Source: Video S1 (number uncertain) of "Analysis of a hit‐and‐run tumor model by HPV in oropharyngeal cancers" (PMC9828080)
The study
The authors use UDSCC2 (SCC2), a human HPV type 16-positive oropharyngeal cancer cell line that constantly expresses Cas9. Doxycycline (10 µg/ml) switches on a guide RNA, so that a chosen viral oncogene can be cut, and they test what this does to the cells in culture and to tumours in mice.

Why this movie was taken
It is one of a set of culture movies comparing SCC2_Cas9 lines, with a guide against HPV16 E7, a guide against HPV16 E6, an off-target guide (HPV18 E7) or possibly no guide. The file does not say which line this is. Cells were filmed without stain by holographic phase imaging (Holometer) at 37°C and 5% CO2 in 24-well plates. There is no fluorescent marker; grey level reflects phase shift, brighter where cells are optically thicker. Single panel; printed scale bar 100 µm. Frame interval and total duration are not stated.

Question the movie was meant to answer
How do the number, shape and survival of the cells in this culture change over time?

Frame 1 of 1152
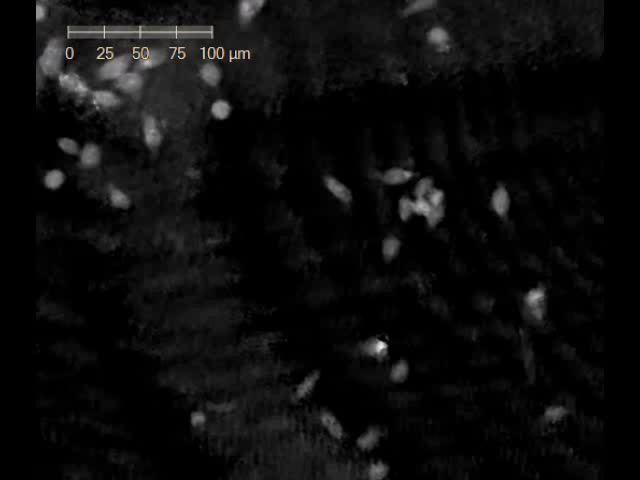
These are human oropharyngeal carcinoma cells that carry HPV16, and their growth normally leans on two viral oncoproteins. From other work, E7 drives the retinoblastoma protein to destruction, freeing E2F to push cells into S phase, while E6 recruits the ligase E6AP to degrade p53, muting the arrest and death that such forced cycling would provoke. The cells make Cas9 constantly, and doxycycline supplies the guide. Cutting E7 should restore Rb's brake and cutting E6 should let p53 return, whereas an HPV18 guide should leave HPV16 intact. Which line this is, and whether the guide is already on, cannot be told here.

At the start the culture is sparse, with roughly thirty cells scattered singly or in loose groups and ample free surface for division and migration. Many cells are spindle-shaped or oval, some with tapered ends, about 15–20 µm long, which suggests that they have attached and begun to spread. A few are compact, round and optically thick; they could be in mitosis, still settling or dying, and one frame cannot separate these. One tight, irregular cluster holds several cells or cell pieces, perhaps clumped at plating. No widespread death is evident, so this is the baseline for later growth or loss.

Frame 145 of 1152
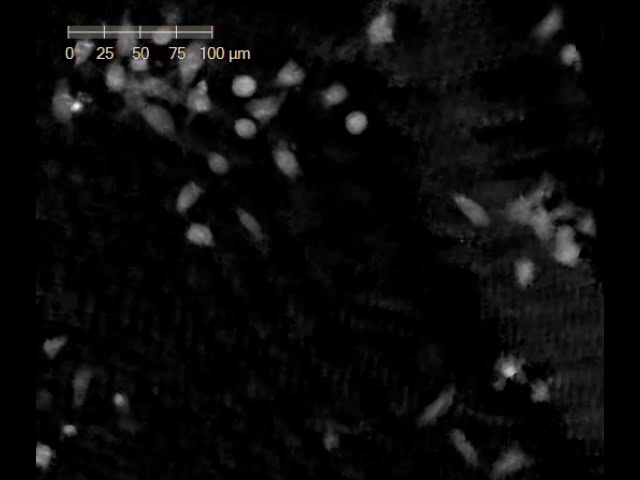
The tumour cells are still attaching, spreading and changing shape, with no completed division clear in this interval. All cells move together by about 90 µm, so the field itself has shifted; cells newly seen on one side have entered view and are not evidence of growth.

Once that shift is allowed for, most cells have hardly migrated. The tight cluster first loosened into distinct cells that reach out to one another, then partly merged again, so it holds several living cells rather than mainly pieces. One compact cell drew out into a spindle, probably as actin and adhesions pulled it flat.

Two elongated cells have now become smooth, round and thick. Mitotic rounding is possible, but one was also round at the start and elongated in between, so loosened adhesion could explain it. A spindle cell beside the cluster shrank to a small, very dense body before leaving view, possibly dying. Isolated losses like this do not identify which gene, if any, was cut.

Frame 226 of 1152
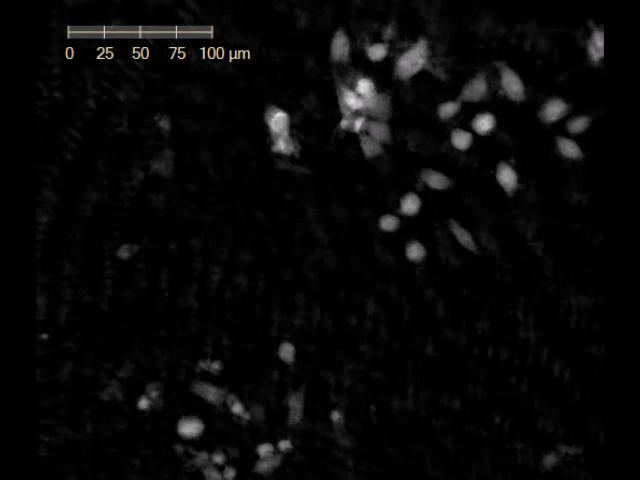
The tumour cells are now completing division. A smooth, round cell splits into two daughters early in the interval, and a neighbouring round cell does the same. An angular cell contracts, becomes very thick, then separates into a pair, as expected when mitotic cells loosen adhesions, stiffen their cortex and constrict a cytokinetic ring. All three pairs persist. The earlier doubt is therefore partly settled: at least two of those round cells were mitotic. Another stays single after changing shape and rounding again, so rounding alone is not enough.

The field shifts by about 150 µm, so raw counts mislead: the cluster I followed from the start leaves view, and a second dense group, only partly visible at first, moves in. In this new cluster, spread cells draw into a compact mass, then some flatten out again, suggesting actomyosin contraction along shared contacts. Beside it, a curved strand of cells contracts into a ragged, dense lump; it could be dying or merely detaching.

Divisions do not exclude E7 or E6 cutting, since existing protein and already committed cells could carry mitosis through.

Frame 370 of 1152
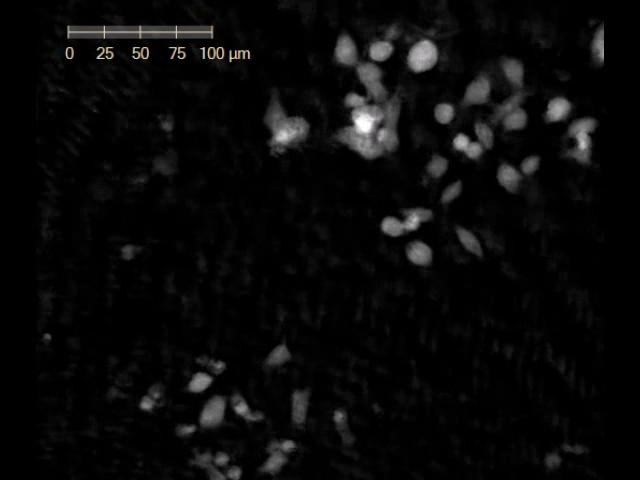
The tumour cells are now multiplying faster than they are being lost, with at least five divisions. In the loose group beside the cluster, one rounded cell divides early; a second cell rounds up and divides, and a third rounds, turns ragged, elongates and then splits more slowly. In the chain below, a further cell divides, and soon afterwards an elongated cell yields two smaller ones. Another rounded cell stays thick much longer before becoming a closely joined pair at the end, probably also a division. The field hardly shifts, so this local increase is real. Such cycling means Rb and p53 have not imposed a general arrest, though it does not show whether either viral gene was cut.

A large round cell in the distant group turns ragged, sheds a small body and flattens as one large cell; it may have slipped out of mitosis or divided very unequally. Above the cluster, an angular cell rounds up, probably entering mitosis.

The ragged lump beside the cluster spreads again, so it holds living cells, weakening my suggestion that it was dying. The cluster keeps spreading and re-compacting, ending with a very thick core where cells probably pile up. Two cells at the margin become one ragged mass, perhaps through contact or early death.

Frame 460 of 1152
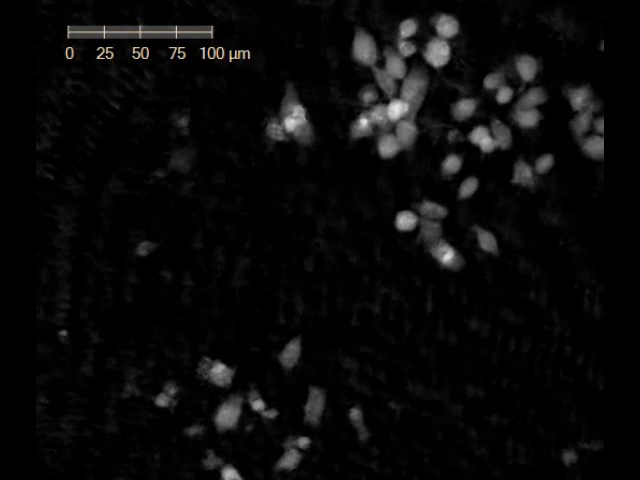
The tumour cells are cycling briskly, with about five new divisions in the dense part of the culture. The large cell that rounded above the cluster briefly turns uneven, contracts into a very thick sphere, then splits quickly into two daughters that stay side by side, which confirms the mitosis I suspected. Its smaller neighbour rounds and divides almost at the same time. An angular cell in the loose group later does the same, and at the field's margin two round cells split one after the other, their daughters flattening at once into a shared, ragged patch. The closely joined pair remains together beside a spread cell, so its separation is still unsettled.

The cluster's thick core opens into distinguishable cells, one strongly elongated, so its cells were piled up reversibly, probably by actomyosin pulling on shared contacts. The ragged lump beside it spreads, then bunches again. The ragged mass at the margin resolves into smoother cells, weakening my suggestion of early death.

One cell next to the loose group becomes ragged and spiky, perhaps retracting or stressed. The distant group shows no clear division, so growth is uneven. None of this identifies the guide.

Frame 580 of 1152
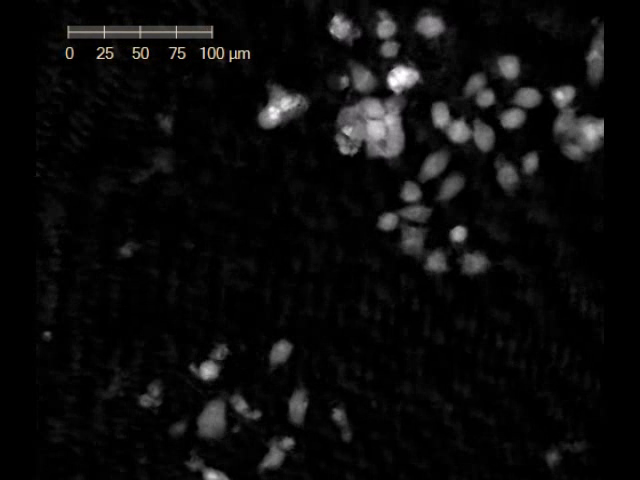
The tumour cells are both proliferating and, for the first time convincingly, dying. In the chain below the loose group, the rounded cell elongates and divides early; one daughter briefly rides over a spread neighbour before settling beside it. At the chain's end, a cell with a thick spot resolves into two bodies, either another division or a small cell lying on top.

At the cluster's edge, a ragged cell contracts into an extremely dense body and then breaks into many small lumps that persist. This order suggests apoptosis, in which caspases drive shrinkage, blebbing and fragmentation. E6 loss could favour it through p53, but one death cannot reveal the guide.

The surviving cluster heaps up and re-spreads, and the lump beside it does likewise, though granular pieces suggest some of its cells are damaged. The spiky cell smooths out for a while but is ragged again at the end, so it keeps its hold without settling. The closely joined pair becomes one thick body; either cytokinesis failed and the halves fused, which would leave a cell with doubled chromosomes, or it never divided. The distant group still shows no clear division.

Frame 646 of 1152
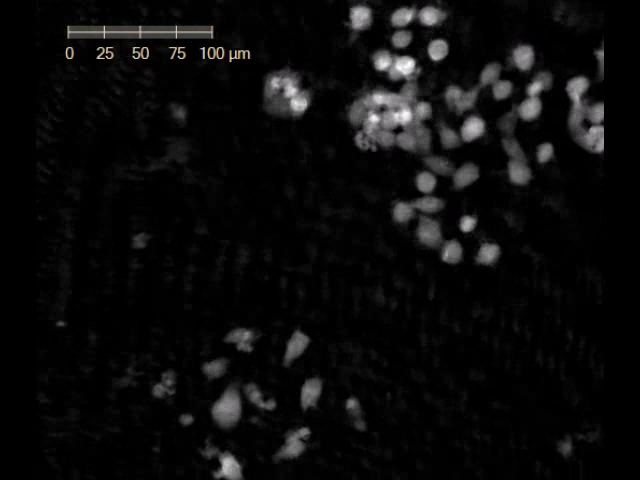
The tumour cells go through another dense burst of division, centred on the loose group. One cell rounds up, splits quickly, and its two daughters soon flatten and lengthen, as cells do when they rebuild adhesions after mitosis. Nearby, a spindle cell draws in its ends, becomes a smooth sphere about 13 µm wide and divides within a few frames into two equal daughters that spread at once. Another rounds and leaves a closely paired, overlapping set, probably a third division. Above the cluster a fourth rounds, contracts and breaks into several lobes that re-spread, probably also dividing, although crowding blurs the count. A further cell becomes large, smooth and thick and remains single, probably in mitosis.

Repeated division this late makes a general Rb- or p53-driven arrest less likely, although an off-target guide, inactive guide or incomplete cutting would all fit.

The cluster heaps up, then reopens with its thick cells separated by gaps. Last interval's fragments still cling to its edge, supporting death of that cell. The neighbouring lump spreads into a broad, uneven patch, so at least some of its cells still adhere. In the distant group, a round cell draws apart from a ragged neighbour, but division is uncertain; the large cell stays undivided.

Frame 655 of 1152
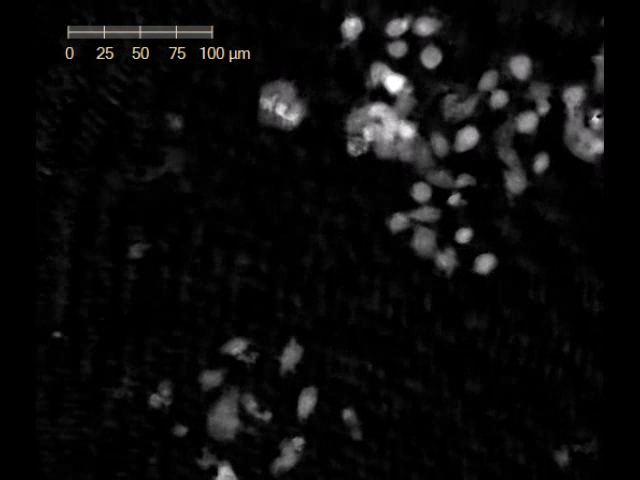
The tumour cells keep cycling, with one further division in the chain below the loose group. An oval cell there draws in its ends, becomes compact and round, then splits abruptly into two smaller bodies with an open gap between them. This order fits mitotic rounding and cytokinesis; both products are already irregular, probably because they are re-attaching. The large, smooth cell I took to be in mitosis stays thick and single, so that reading remains open.

Other cells are mainly changing adhesion. Near the cluster, a cell pushes out a broad, very thin sheet, probably an actin-driven lamella, and holds it. At the chain's far end, a smooth cell turns ragged, either spreading or becoming stressed. The cluster closes its gaps and heaps up again, while cells on its flank flatten outward.

In the distant group, the large cell flattens and widens without dividing, so it still grips the surface. No new death is clear, and the guide remains unidentified.

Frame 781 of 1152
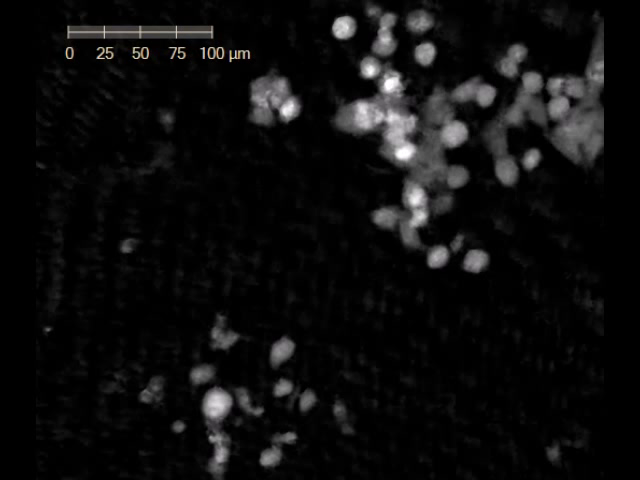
The tumour cells keep dividing, and the distant group, quiet until now, gives its first clear division. One oval cell there rounds up, splits quickly and leaves two smaller daughters that persist. Its large neighbour contracts late from a broad, flat shape into a smooth, thick sphere; mitotic entry is likely, though lost adhesion is possible. At the loose group's outer edge, a cell that has long been round turns uneven and splits into two stacked daughters that stay together. At the field's margin, a rounded cell probably yields a joined pair just at the end.

In the chain, the last pair of daughters flattens, supporting that division. Nearby, a small cell turns ragged and dwindles to a faint shred, probably through death.

The large, thick cell in the loose group stays round and single throughout, so ordinary mitosis now looks less likely; delayed mitosis or weak adhesion would fit.

Flat cells now bridge the cluster and loose group. The lump beside them resolves into about four rounded cells, so much of it was living. Cycling and scattered death still do not reveal the guide.

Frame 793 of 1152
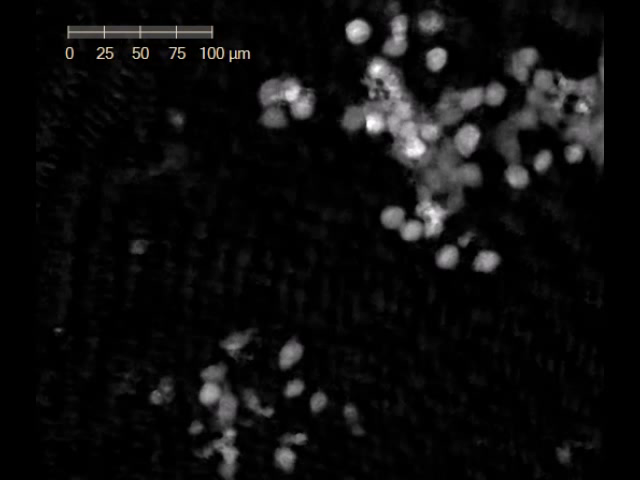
The distant group completes a second division. The large cell I thought was entering mitosis holds its thick, smooth sphere briefly, then quickly separates into two unequal-looking bodies that remain side by side, one round and the other longer and flatter. This confirms mitosis; the apparent size difference probably reflects one daughter re-spreading first.

Elsewhere the tumour cells mainly change adhesion, and some look damaged. Below the cluster, an uneven cell and then its spread neighbour round up. Neither divides, so they could be entering mitosis or loosening their grip. The thick cells they touch become ragged, and the cluster's upper arm breaks from smooth bodies into a granular, perforated mass, suggesting blebbing and perhaps early apoptosis, although this cluster has recovered from heaping before. Similar pits appear late among the cells by the broad flat patch.

The loose group's large, thick cell becomes oval yet stays single, keeping delayed mitosis possible. Growth and suspected damage now coexist, which still does not identify the guide.

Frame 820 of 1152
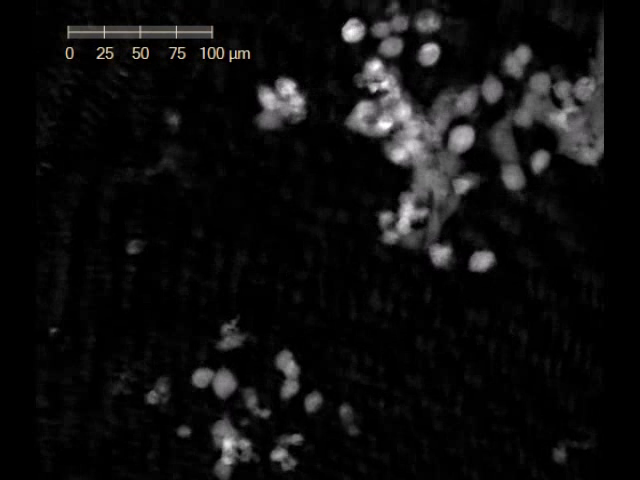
The tumour cells go through another burst of division, strongest around the cluster. The two cells that had rounded below it probably both divide: the nearer one splits into several-lobed company with its ragged neighbours, then the outer one becomes two small, smooth bodies that stay together. That favours mitotic entry over the loosened grip I had left open, although crowding obscures the first split. A cell at the end of the cluster's side arm rounds up, separates into two bodies and flattens back into the arm, and on the opposite flank a cell that has been smooth and round lengthens and splits just at the end. In the distant group, an oval cell rounds up, splits quickly and leaves a daughter against a neighbour, its third clear division. Above the cluster, one of two stacked cells probably divides as well.

The broad flat patch loses most of its pits and absorbs a round cell at its edge, weakening my suspicion of damage there. The cluster's upper arm stays granular and perforated without breaking up, so stress and early apoptosis both remain possible. The isolated foursome contracts into a thick, ragged clump. The loose group's large cell is still undivided. Continued cycling argues against a culture-wide arrest, but does not identify the guide.

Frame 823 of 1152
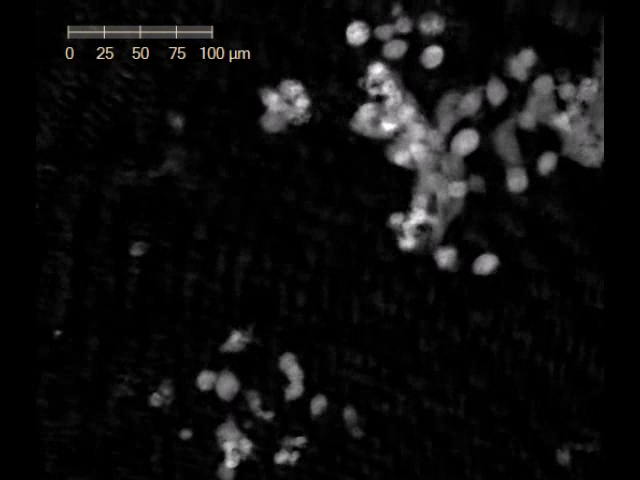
The tumour cells mainly re-spread over these three frames, with no new division starting. On the cluster's flank, the two products of the cell that has just split settle quickly: one becomes a compact body on a spread neighbour, the other a thinner body beside it. Because their parent rounded up and lengthened first, they are probably daughters rebuilding adhesions after mitosis, at unequal speed.

The fastest remodelling is at the cluster's lower end, where the ragged, several-lobed cells swing from a cross-shaped heap into a thick ring around a thin centre. Actomyosin pulling on shared contacts, or blebbing of damaged cells, could do this; the pieces stay attached, so death is not established.

The two smooth bodies below the cluster remain separate and have not re-flattened. The upper arm is still perforated but intact, and the foursome still clumped. The loose group's large cell stays oval and undivided, prolonging its suspected delay. Survival and growth are essentially unchanged here.

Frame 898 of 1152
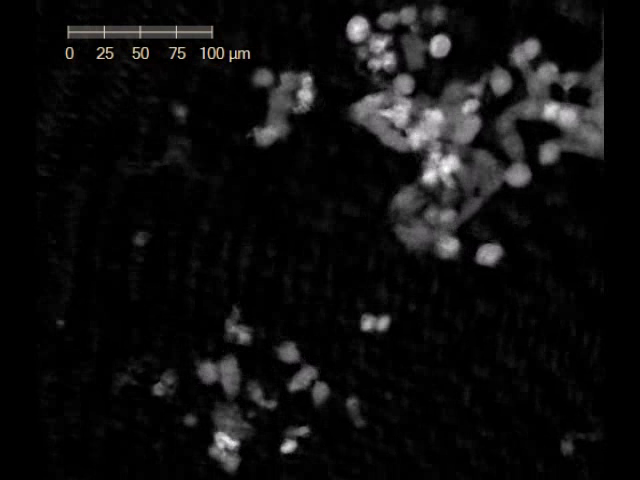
The loose group's long-undivided cell finally divides, and abnormally. It rounds into a sphere about 17 µm wide, holding roughly twice the total phase, and so probably twice the dry mass, of a rounded cell that divided normally earlier. It then separates abruptly into three bodies of similar size, which settle against the cluster. A three-way split fits a multipolar spindle in a cell with doubled chromosomes, which in other cells is commoner when p53 is lost [PMC3208627]; a neighbour moving in as the third body is less likely, since the two clearest bodies hold only about 60% of the sphere. Nearby, a smaller cell rounds and splits in two the ordinary way. In the broad patch, a thick body probably becomes a pair.

The cluster mostly recovers. Its lower ragged ring opens into a broad, thin sheet along the flank, with thick bodies on top, so the earlier blebbing there looks reversible. By contrast, granular material separates from the upper arm and ends as a knot of small lumps among the cells above, which favours apoptosis, though detached clumped cells remain possible.

The foursome partly separates and flattens. A doublet appears abruptly in open space, probably drifting in with the medium, so it is not local growth.

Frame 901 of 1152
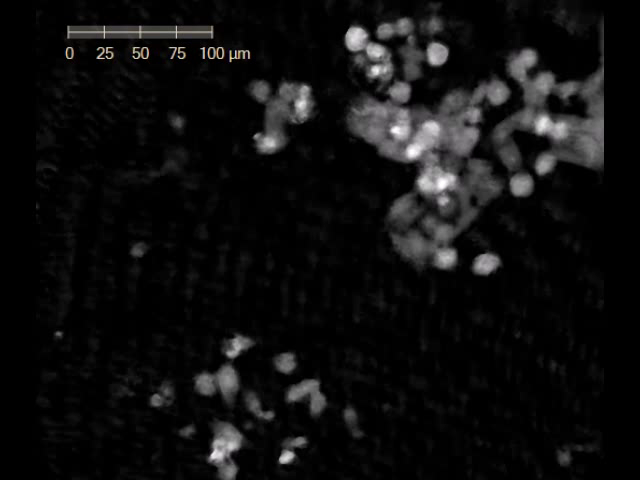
The tumour cells mainly re-spread and rearrange their contacts, with no clear new division. In the cluster's upper arm, the slit between two cell strips fills in quickly and the arm becomes a broad, thin sheet with a frayed edge, while thick bodies remain on top. Actin-driven lamellae probably closed the gap, so living cells survive in this arm and my suspicion of death there should be limited to the shed material. That material stays a knot of small lumps without re-flattening, which still fits apoptosis.

On the lower sheet, a small dense body separates from the thick bodies and persists; it could be a bleb, a fragment or a small cell. In the distant group, an oval cell extends until it touches its neighbour, and the pair stays joined.

The doublet in open space vanishes within one frame, supporting my view that it was loose from the medium; its loss is not evidence of local death.

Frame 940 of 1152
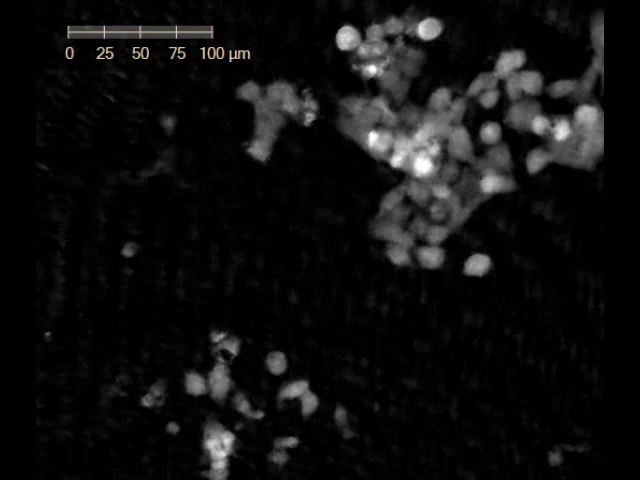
The tumour cells are dividing and spreading into one another's gaps, while some probably die. At least two, probably three, divisions occur around the cluster. A round cell on its upper margin splits in two, and the daughters soon flatten into a thin bridge to the cells above. Beside the lower sheet, a round cell becomes textured, parts into two ragged lobes and is replaced within a few frames by pointed, spread material gripping the sheet's edge; this is probably division with immediate re-spreading, although the daughters blur together. On the flank, a third cell becomes fully thick and smooth, then splits quickly into two bodies that persist.

The curved strand joining the broad patch draws apart late into a round body and a flatter one. These could be two overlapping cells separating, or one cell rounding.

In the foursome, the lowest cell rounds and flattens again, and its neighbours spread, but the end cell breaks into small granular lumps, probably by apoptosis. The knot above the cluster also stays lumpy beside a cell that spreads thinly, so damage remains local. One ragged cell in the distant group develops a clear pit, perhaps from stress or folding. The guide remains unidentified.

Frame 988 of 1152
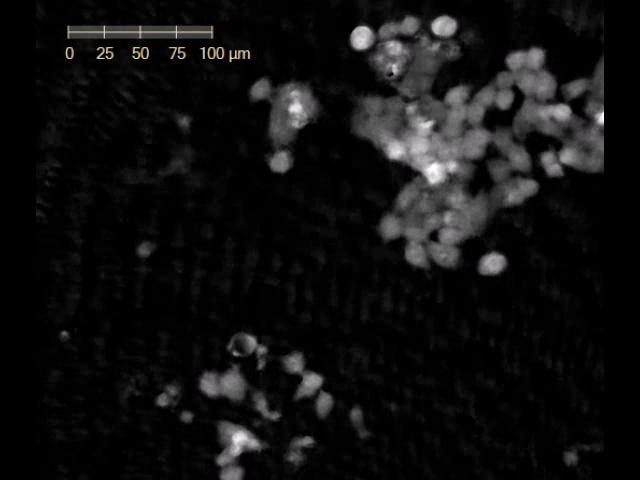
The tumour cells are closing ranks into a sheet while still dividing, and a few damaged cells deteriorate. At the edge of the broad patch, a cell draws free of the sheet, rounds up and splits into two bodies that soon merge back into the edge; its smooth round neighbour lengthens into two joined halves just at the end. Both look like mitosis. In the lower cluster most gaps fill, probably by lamellae and new contacts. On the flank, a round cell flattens early to bridge its neighbours, but the strip of cells below it later pulls partly away, opening a gap. Above the flank, an elongated body resolves into two persistent round ones, from either division or overlapping cells parting.

In the distant group, the pitted cell becomes a smooth, thin-centred ring, which weakens folding as an explanation. A large vacuole or swelling with loss of cell contents is more likely, so it is probably dying. The lumpy cell below it spreads, and three others link into a chain.

The foursome's granular end swings back onto a flat neighbour, so shed fragments or a stressed, attached cell both fit. The knot above the cluster stays granular; its new dark pit may be only a phase-reading error in dense material. A ragged, pitted area appears within the cluster. Damage remains patchy.

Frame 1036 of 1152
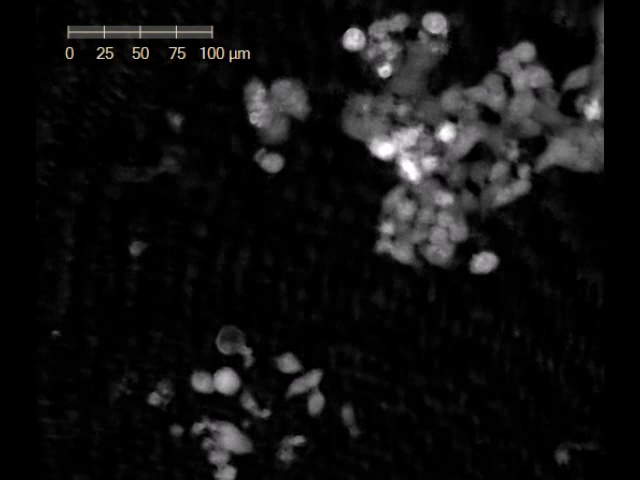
The tumour cells are still dividing, while death stays confined to single cells. At the lower cluster's outer edge, a spread cell rounds up, splits into two stacked bodies, then turns lower and more irregular: mitosis followed by probable re-attachment. On its inner side, another cell rounds and is quickly replaced by flatter bodies that re-bridge a gap; this could be division or simple re-spreading. Within the upper cluster, a flat cell becomes a smooth, thick sphere and remains single, probably entering mitosis. On the flank, another cell rounds and holds its sphere, then at the very end parts into two ragged pieces with a gap between them, probably cytokinesis caught in progress, though a bursting or blebbing cell is not excluded.

The distant group's ring-shaped cell fades to a dim, thin disc, strengthening the case that its membrane failed and its contents leaked out. Beside it, a cell rounds early and stays undivided, so mitotic delay or weak adhesion are possible.

The foursome's lowest cell pulls away while the others bunch together. This mixture of cycling and local death still does not identify the guide.

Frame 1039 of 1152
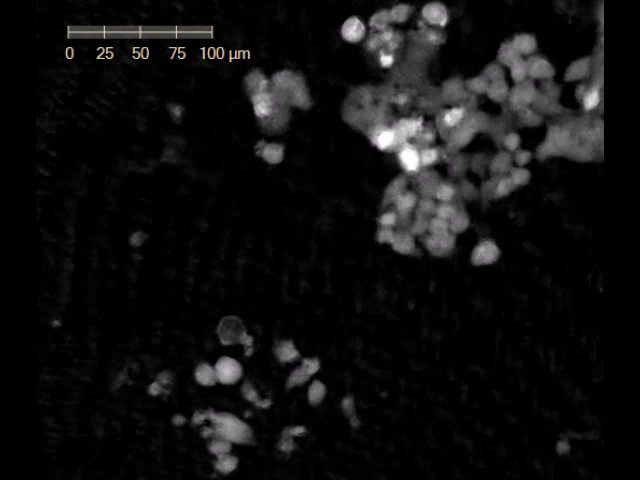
The tumour cells finish one division and otherwise change shape and contacts over these three frames, with no new death, once a shared shift of about 7 µm is discounted. On the flank, the two ragged pieces smooth out into two compact bodies, the larger one round. Daughters regaining a smooth cortex after cytokinesis would look like this, whereas a dying cell would be expected to fragment further, so division is now the better reading.

In the upper cluster, the smooth sphere I took to be entering mitosis turns elongated and uneven while staying very thick. That could be anaphase elongation or cortical blebbing; two daughters cannot be resolved, so mitosis stays unproven. The single cell outside the lower cluster also becomes blunter but does not split.

In the distant group, a joined pair parts into an oval cell and an irregular neighbour, probably as their contact loosens. The ring-shaped cell stays dim and thin, without recovering, which supports its death. The round cell beside it remains undivided.

